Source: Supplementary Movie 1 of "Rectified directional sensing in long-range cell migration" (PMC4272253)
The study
The authors examine how Dictyostelium discoideum cells read chemoattractant (cAMP) signals that change in space and time, using live imaging, microfluidics and modelling.

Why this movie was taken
It films cAMP signalling and cell movement together in a natural aggregation field, before the artificial stimuli. Starved wild-type Ax4 cells form a monolayer on agar, placed upside down on a glass-bottom dish at 22 °C. All express the FRET cAMP sensor Epac1-camps; about 2% also express RFP for tracking. Left: sensor ratio I485/I540 (yellow, high cAMP; purple, low). Middle: ratio difference between frames 20 s apart (green, rising; black, falling or unchanged). Right: bright field (grey) with RFP cells (magenta). One image every 20 s, about 150 min; printed clock is time since nutrient removal (h:min:s). Field stated as 0.4 mm × 1.2 mm, probably all three panels together, so about 0.4 mm per panel (our inference).

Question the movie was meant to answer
How does the cAMP signal vary across the field over time, and how do the labelled cells move in relation to it?

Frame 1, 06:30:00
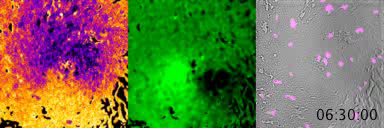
Starved *Dictyostelium* cells are gathering into a multicellular aggregate by relaying cAMP. From other work, extracellular cAMP binds the receptor cAR1, which activates adenylyl cyclase A. The cell makes and secretes more cAMP, exciting its neighbours, then adapts while phosphodiesterases clear the signal. Refractory cells behind the front keep waves travelling outward, while cells crawl inward against them. Each passing wave presents a puzzle: its gradient points toward the source at the front but away from it at the back. Here Epac1-camps reports cAMP inside the cells, the difference map separates rising from falling phases, and sparse RFP cells show who moves when.

At 6.5 h the monolayer is already signalling collectively: cells across one broad region share high cAMP, bordering a region of low cAMP. Near the middle of the field, cells with steeply rising cAMP sit beside a patch where it is falling or flat. Opposite phases meeting around a small area suggest a rotating spiral wave with its core here, although one frame cannot show rotation or exclude a curved passing front. The cell layer is mostly continuous, with gaps mainly at its margins, and RFP cells remain scattered, a few close together near the presumed core. Their direction of travel cannot yet be judged.

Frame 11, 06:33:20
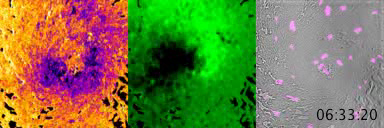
The cells are relaying cAMP as a rotating spiral. Over 3 min 20 s the steeply rising sector swept clockwise from one side of the core, over its top, to the other side, while the falling-or-flat sector swung through the opposite half. This supports the spiral reading over a passing front. Roughly half a turn implies a period near 6–7 min if the pace holds. Probably each sector excites its recovered neighbours just ahead, while adaptation and cAMP degradation silence those behind, so the wave chases its own tail without needing a pacemaker cell. The Epac1-camps map agrees: cells once low now have high cAMP, leaving a low-cAMP arc curled around the core.

RFP cells move far more slowly than the wave. Several outer cells shift about one body length or less toward the centre. Some near the core edge round it counterclockwise, against the rotation, as expected if cells advance into the oncoming front, though these displacements are small.

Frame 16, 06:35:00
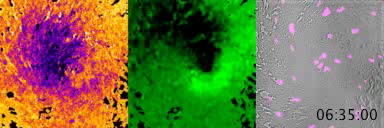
The spiral keeps turning clockwise and sheds its arm outward. In 1 min 40 s the steepest cAMP rise swung from above and beside the core to beneath it, about a quarter turn, fitting the pace estimated earlier. Falling cAMP began as a compact patch beside the core and became a band reaching the top of the field, its inner end swinging round with the arm. The point where rising and falling cAMP meet stays in place within roughly 15 µm, about a cell length. The wave tip therefore pivots on a very small core; cells there probably turn around a patch still too refractory to cross. Epac1-camps agrees: cells that had high cAMP above the core are now low, while those to its right and below have refilled.

RFP cells mostly creep half a body length or less inward. Upper cells drift inward as their cAMP falls, with no clear outward reversal, so the back of the wave does not visibly draw them back. The falling sensor signal only approximates the reversed external gradient, however.

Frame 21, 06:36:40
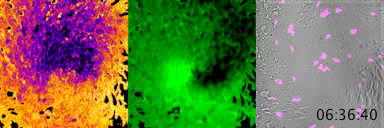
The cells have now carried the spiral through almost one full turn since 06:30, giving a period near 7 min. The steepest cAMP rise moved clockwise from beneath the core to its left flank, while falling cAMP swung from above the core to its right and lower right. The boundary between the two shifted smoothly around the core, so the tip is re-exciting cells continuously rather than in bursts. Epac1-camps agrees: cells right of the core lost high cAMP while those below gained it. Upper cells have almost stopped falling and now hold a flat, low cAMP level, probably still recovering from adaptation before the next steep rise.

RFP cells stay slow. Several upper cells edge a few micrometres inward or counterclockwise, including one whose neighbourhood has falling cAMP; left-flank cells barely move. Again no clear reversal appears. Bright-field texture and monolayer gaps at the lower right become elongated, perhaps because cells there stretch after the front passed.

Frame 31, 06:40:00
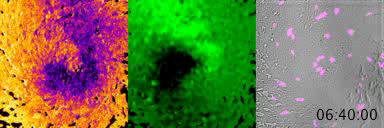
The cells carry the spiral about another half turn clockwise in 3 min 20 s, so its period holds near 7 min. Steep cAMP rise travels from the left flank over the core to its upper right, while falling cAMP passes beneath the core and takes over the left flank. Cells there switch from steep rise to fall in roughly two minutes, probably as adaptation shuts down adenylyl cyclase A and phosphodiesterases remove cAMP. Epac1-camps shows the newly excited cells as a high-cAMP tongue curling into a low-cAMP hook; some of that tongue is already falling while its level remains high.

RFP cells now show direction more clearly: several lower-left cells advance inward by roughly 7–10 µm, left and upper-left ones move down by 10–15 µm, and core cells round it counterclockwise, all broadly against the wave. One lower-left cell keeps moving inward after the local rise has weakened, with no visible turn back. Gaps on that side become slender, suggesting its cells elongate as they move.

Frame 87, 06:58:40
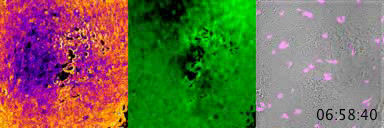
The cells keep relaying a clockwise spiral, but its pivot leaves the centre and the rhythm slows. After 06:42 the tip jumps toward the upper right, so the wave circles a broad low-cAMP disc whose central cells give only a weak pulse near 06:49 and do not fire fully again until about 06:56. The pivot wanders, then settles near 06:54–06:57 roughly 100 µm from its first position. Rises now return every 8–9 min on most flanks, instead of about 7; probably the tip has a longer path around cells it fails to excite.

Over these 19 min, outer RFP cells travel roughly 40–50 µm, the upper ones leftward and the upper-left one downward. They circulate counterclockwise, against the wave, with little net inward progress, unlike before 06:40. Successive waves therefore add up to persistent motion, without visible return trips.

From about 06:49 the sheet roughens beside the core, and gaps open there by 06:58:40 while many left-margin gaps close. Probably circulating cells pull the sheet apart, though local piling-up is possible. The speckled cAMP differences there may reflect moving cell edges rather than signalling.

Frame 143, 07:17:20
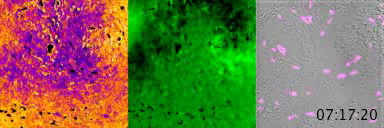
The cells keep the clockwise spiral turning, with a period of about 9 min: rising cAMP reaches the left flank at 07:05 and again at 07:14:20, while cAMP falls from the centre toward the bottom. The slowing proposed earlier therefore holds, although right-flank cells are already rising again by 07:17, under 8 min after their rise near 07:10. Central cells once more fire and drop steeply on both turns. They are excitable again because the pivot now sits well to their upper right, so the arm sweeps across them.

RFP cells show the counterclockwise circulation well. Three cells below the centre travel roughly 50–80 µm toward the right, curving upward into an arc; bottom cells also move right, while some upper cells drift left. At 07:14:20 the lower-central cells lie within falling cAMP yet continue forward without visible reversal. They probably retain their polarity, or respond less to the gradient, while extracellular cAMP declines.

The gaps beside the core enlarge, split and mostly close as others open near the lower margin. This favours transient rearrangement of a moving sheet over lasting rupture.

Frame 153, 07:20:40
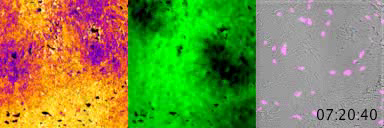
The cells carry the clockwise wave from the right flank through the centre toward the left, with falling cAMP close behind: at the right of centre they switch from steep rise to fall within about two minutes. A second rise spreads from the upper left, starts falling by 07:19:40, and joins the first in a continuous rising band. Epac1-camps shows the low-cAMP centre filling, leaving separate low regions on both sides. Two falling sectors flanking one rising band suggest either a second arm or merging with a neighbouring wave, so one simple rotating arm no longer describes the field. The left-central rise follows the 07:14:20 passage by only about 6–7 min, which weakens my steady 9-min estimate.

The RFP cells in the lower-central arc advance roughly 15–30 µm rightward and upward, still counterclockwise. Several continue by about 5–10 µm after falling cAMP overtakes them, again without reversal. Persistent polarity or reduced sensitivity while cAMP declines could explain this.

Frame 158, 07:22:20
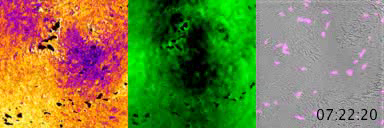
The cells extinguish the rising band from within. The falling sector right of centre moves leftward into the middle by roughly 90 µm and extends upward, while the upper-left one drifts toward it; they link across the top by about 07:22. This favours merging of two excitations, since each leaves refractory cells that the other cannot re-excite, though two closely spaced arms remain possible. Rising cells are now split between the left and right flanks. Epac1-camps shows the low-cAMP centre spreading as the left flank fills, and right-flank cells have already switched from falling to rising.

RFP cells on the left and lower left move roughly 5–12 µm rightward, toward the oncoming rise. Lower-central arc cells gain only about 4–7 µm while their cAMP falls, still without turning back, so they may slow between waves.

Gaps open and widen left of the merging sectors, probably because neighbouring cells pull apart; rising specks at their rims may be moving edges.

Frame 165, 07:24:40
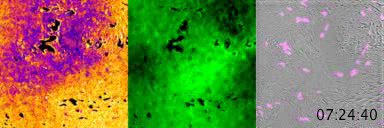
The relay network re-excites its centre while the last wave leaves as two pieces. The joined falling sector thins and splits by about 07:24, one part moving left, the other clockwise over the top to the upper right. Steep cAMP rise sweeps from the right flank into the lower centre behind it. The Epac1-camps map still reads low at the centre, so these cells are just starting their response.

Central cells last rose around 07:20, so they recovered within roughly 5 min, against nearly 8 min for the turn before. Rising and falling cAMP still pivot around the same upper-right core; a brief second pivot at the left margin, beside the merged excitations, is fading. That favours one arm returning sooner, after a neighbouring wave ran into it, over two lasting arms.

RFP cells in the lower-central arc advance roughly 10–15 µm rightward or upward as cAMP climbs, faster than in the preceding fall, which supports slowing between waves. Lower-left cells also move right, upper ones slightly left and down: still counterclockwise. A left-hand cell keeps inching right while falling cAMP crosses it, without reversing.

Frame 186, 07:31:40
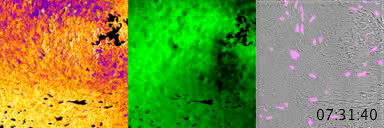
The cells now fire faster: at the right of centre cAMP falls around 07:26 and again by 07:31:40, so the local rhythm is about 5–5.5 min. A single falling patch runs from there through the centre to the upper left, reaching the top by 07:30:40, as a new rise fills the centre behind it. One arm turning clockwise around the upper-right core explains this, and no second excitation enters, so the one around 07:19 was probably a passing neighbour. Epac1-camps shows the central low phase lasting only a couple of minutes; adaptation and recovery have probably sped up.

RFP cells keep circulating counterclockwise: left and upper cells move downward or inward, lower cells rightward, mostly by 25–40 µm. A cell near the centre nearly stalls around the fall, then resumes without reversing. Several upper cells elongate along their path, perhaps aligning into files. Gaps left of centre close while a large one opens at the upper right, close to the proposed core.

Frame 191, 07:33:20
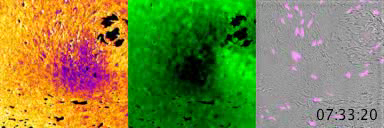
The cells hand the wave on quickly: cAMP falls through the centre, spreading about 100 µm leftward in 100 s, while right-flank cells start rising again within a minute or so of their own fall. Epac1-camps agrees, with low cAMP leaving the right flank and forming a central island inside high-cAMP cells. In the upper field a steep rise slows toward a plateau, probably as adaptation begins to curb cAMP synthesis there. This right-to-left passage beneath the upper-right core fits a single clockwise arm.

RFP cells under the upper rise move about 10–15 µm downward, while one in the central fall gains only about 6 µm, continuing right without reversing. This suggests that advance is strongest while cAMP climbs, with polarity persisting afterward, though regional differences could contribute. A lower-central cell still moves about 12 µm right, and right-flank cells edge upward, keeping the circulation counterclockwise.

The upper-right gap splits into pieces as cells bridge it, again favouring transient rearrangement.

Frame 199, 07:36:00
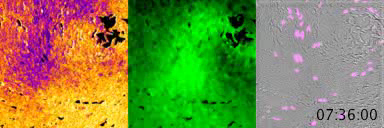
The cells re-excite the centre just behind the departing wave, turning the single arm clockwise again. Steep cAMP rise moves from the right flank into the centre, roughly 130–150 µm in 160 s, and climbs toward the gaps. Central cells go from steep fall to steep rise in a little over two minutes, so their refractory phase must be short. The fall moves through the upper left, and Epac1-camps shows a low-cAMP hook over the upper-right core, strengthening the one-arm reading. Right-flank cells are already leaving their rise, consistent with a rhythm near 5 min.

RFP cells on the right and lower centre advance about 15–20 µm rightward or upward, and upper-left cells drift down about 7–12 µm, still counterclockwise. One central cell moves 5 µm or less through both fall and rise, without reversing. My link between rising cAMP and faster advance is therefore not universal; this cell may sit near the circulation's centre. The slender gap below it breaks into a row along the rightward path, perhaps through shear.

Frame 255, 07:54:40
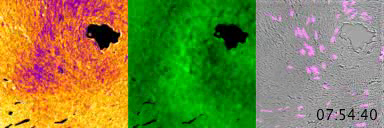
The cells now circulate around a persistent bare patch, while their cAMP pulses become shallower and faster. By 07:42 the upper-right gaps fuse, where the arm has been pivoting, into a hole nearly 90 µm wide; it reaches about 100 µm by 07:50 and remains open. My reading of transient rearrangement therefore fails for this gap; probably cells streaming around it keep it open, and it could anchor the wave tip.

After 07:38 the difference map loses roughly half its contrast, and Epac1-camps shows a less complete low phase at the centre. Each rise still sweeps clockwise, from the right flank through the centre to the left, but the interval shortens from about 4 min near 07:40 to about 3.5 min by 07:54. Cells probably recover less between such closely spaced pulses.

Central and left RFP cells, including ones that had barely advanced, travel about 60 µm down and right. Others move down the hole's left rim, and right-flank cells leave the field: still counterclockwise, without lasting reversals. Their pace, near 3 µm/min against the wave, no longer differs between rise and fall. New cells arrive from the top.

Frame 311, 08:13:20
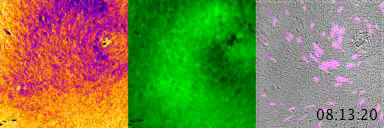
The circulating cells close the hole, and their signalling stumbles, then deepens, as it disappears. The bare patch shrinks steadily from 07:54 to about 40 µm at 08:07; cells fill it by about 08:11 and only specks remain at 08:13. Probably inward-moving cells are compacting the centre of the aggregate.

Pulses shorten to about 3 min by 08:04. The wave then breaks up below the closing hole: right-flank cells fire near 08:04 and again near 08:07, while central cells miss a beat and wait about 5 min, from 08:04 to 08:09, for their next strong rise. Its swing is about twice as large as before, and the following rise comes nearly 4 min later. Perhaps the 3 min rhythm reached the limit of the cells' recovery, so part of a front failed and the longer rest restored a full response; closure of the hole may also have disturbed the tip.

RFP cells advance about 75–90 µm, down the hole's left side and rightward beneath it. They remain counterclockwise, show no net reversal, and gather closer to the closure site.

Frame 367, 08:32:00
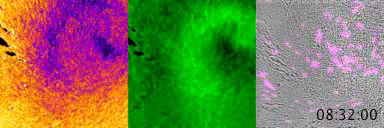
The cells have closed the hole, and their signalling now curls tightly around the closure site. The last opening is gone by about 08:18, yet nested crescents of rising and falling cAMP still wrap that spot at 08:22–08:29. A tight clockwise spiral therefore persists without the gap, which weakens my idea that the hole anchored its tip. Pulses shorten again, from about 3.3 min to just under 3 min around 08:20–08:25. Left-flank cells then miss a beat, going from a rise near 08:18 to one near 08:26, while cells nearer the core keep up. Afterwards the interval lengthens to 3.3–3.7 min and swings near the core deepen. Probably outer cells could not recover fast enough to follow every pulse. Epac1-camps stays higher in the lower outer field with weaker changes, so cAMP swings are strongest near the core.

RFP cells arriving from the left move rightward and downward, form an arc below the closure site and by 08:32 crowd around it, still broadly counterclockwise. The central texture coarsens, perhaps as cells pile into a mound. At the left margin, gaps open amid long oblique streaks, probably where cells pulled toward the aggregate stretch the sheet into streams.

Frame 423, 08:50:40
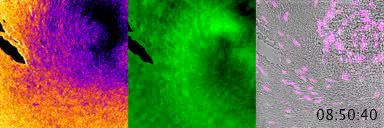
The cells have gathered into a compact, rounded mound at the closure site. Coarse, concentric texture now fills an area nearly 200 µm across, with many RFP cells along its left and lower rim and others inside. This supports the earlier piling-up idea: cells probably stack while still circling, although individual paths inside are too crowded to follow with confidence. Elongated RFP cells at the lower left stream rightward beneath it, roughly 100 µm in 18 min, and upper-left ones move downward, keeping the feed counterclockwise. Behind them the margin gaps fuse into one slit, as expected if departing cells thin the sheet.

The clockwise spiral persists, with cAMP swings deepest around the mound. Its rhythm is steady at about 3 min 40 s, slower than the near-3-min pulses seen before 08:25, and each arm spreads outward over the left flank at roughly 45–50 µm/min. Perhaps the cells have settled at an interval that lets them recover fully between pulses. Epac1-camps reads very low around the mound, though cell stacking could bias the ratio.

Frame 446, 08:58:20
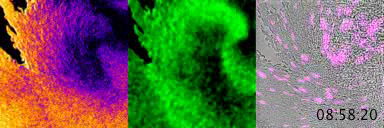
The cells drive a fast clockwise spiral around the mound, still with a period of about 3 min 40 s. Rising cAMP arcs over the top near 08:51, 08:54:40 and 08:58:20, while falling cAMP moves from below the core, up its left side and over the top. Between turns the arm spreads outward on the left. Epac1-camps follows with a rotating low-cAMP hook. The sharper final difference map may reflect image compression rather than stronger swings.

RFP cells on the mound's left rim slide down and then right, gathering into a thick clump, probably stacked while circulating counterclockwise. One cell beside the slit moves roughly 30 µm toward the mound in about one wave period without turning back. Lower-left cells keep streaming right. Behind them, margin gaps lengthen upward into ragged strips, as expected if departing cells pull the sheet into streams.

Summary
Starved *Dictyostelium* cells relay cAMP: from other work, cAR1 activates adenylyl cyclase A, secreted cAMP excites neighbours, and adaptation plus phosphodiesterases end each pulse. Here the cells sustained a clockwise spiral without a visible pacemaker. One turn took about 7 min at 06:30–06:40. The pivot then left the centre and settled about 100 µm away toward the upper right, and turns slowed to 8–9 min until about 07:14. Around 07:20 a wave entering from the upper-left margin ran into the arm. Pulses then quickened to about 5 min by 07:31, 3.5 min by 07:54 and 3 min near 08:04 and 08:20. Each time they neared 3 min some cells missed a beat; from 08:30 the period held at about 3 min 40 s.

RFP cells moved inward and counterclockwise at first, then mainly counterclockwise, against the wave. At the new pivot the sheet opened into a bare patch about 100 µm wide, present from 07:42 and closed by about 08:11. By 08:50 cells had gathered there into a compact mound, fed by streams that probably thinned the left margin.

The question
The movie answers this partly. cAMP rises and falls as a rotating wave: compare 06:30 with 06:40, then the faster spiral at 08:58:20. Labelled cells travel against it, with a large tangential component that inward drift alone misses. Until 07:20 they advanced at roughly 3 µm/min during the steepest rise and 2 µm/min during the fall, but under 1 µm/min in the quiet interval. Thus they slowed after the front yet on average did not follow the wave back. After 07:36, with pulses 4 min apart or less, they kept a nearly even pace through rise and fall. Intracellular cAMP only approximates the external gradient, and no manipulation was made, so the movie cannot show whether persistent polarity, reduced sensitivity or something else prevents reversal.

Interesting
1. The spiral slowed as its pivot moved, sped up to about 3 min, then settled at a longer interval after some cells missed beats. Faster recovery from adaptation, finally reaching its limit, could explain this. The periods and missed beats are clear; the cause is a guess. Elsewhere, aggregation periods fall from 8 to 2–3 min [PMC6478855] and lengthen again in tight mounds [PMC6345914]. Repeating this with altered phosphodiesterase activity would test the idea.

2. A hole opened at the pivot half an hour or more after the pivot had moved there, and the spiral outlived it. So the hole did not draw the pivot there, nor was it needed to hold it. Circulating cells may open and later compact the centre. The order of events is clear; the cause is a guess. Ablating a similar patch, or tracking densely labelled cells around a natural hole, would test this.

3. Late on, Epac1-camps swung deeply around the mound and read low there (08:50–08:58), while the lower outer field stayed higher with weaker changes. Cells may differ in adaptation or differentiation, but stacking could bias the ratio. I have low confidence. Confocal FRET with a cAMP-insensitive sensor as control would separate these.

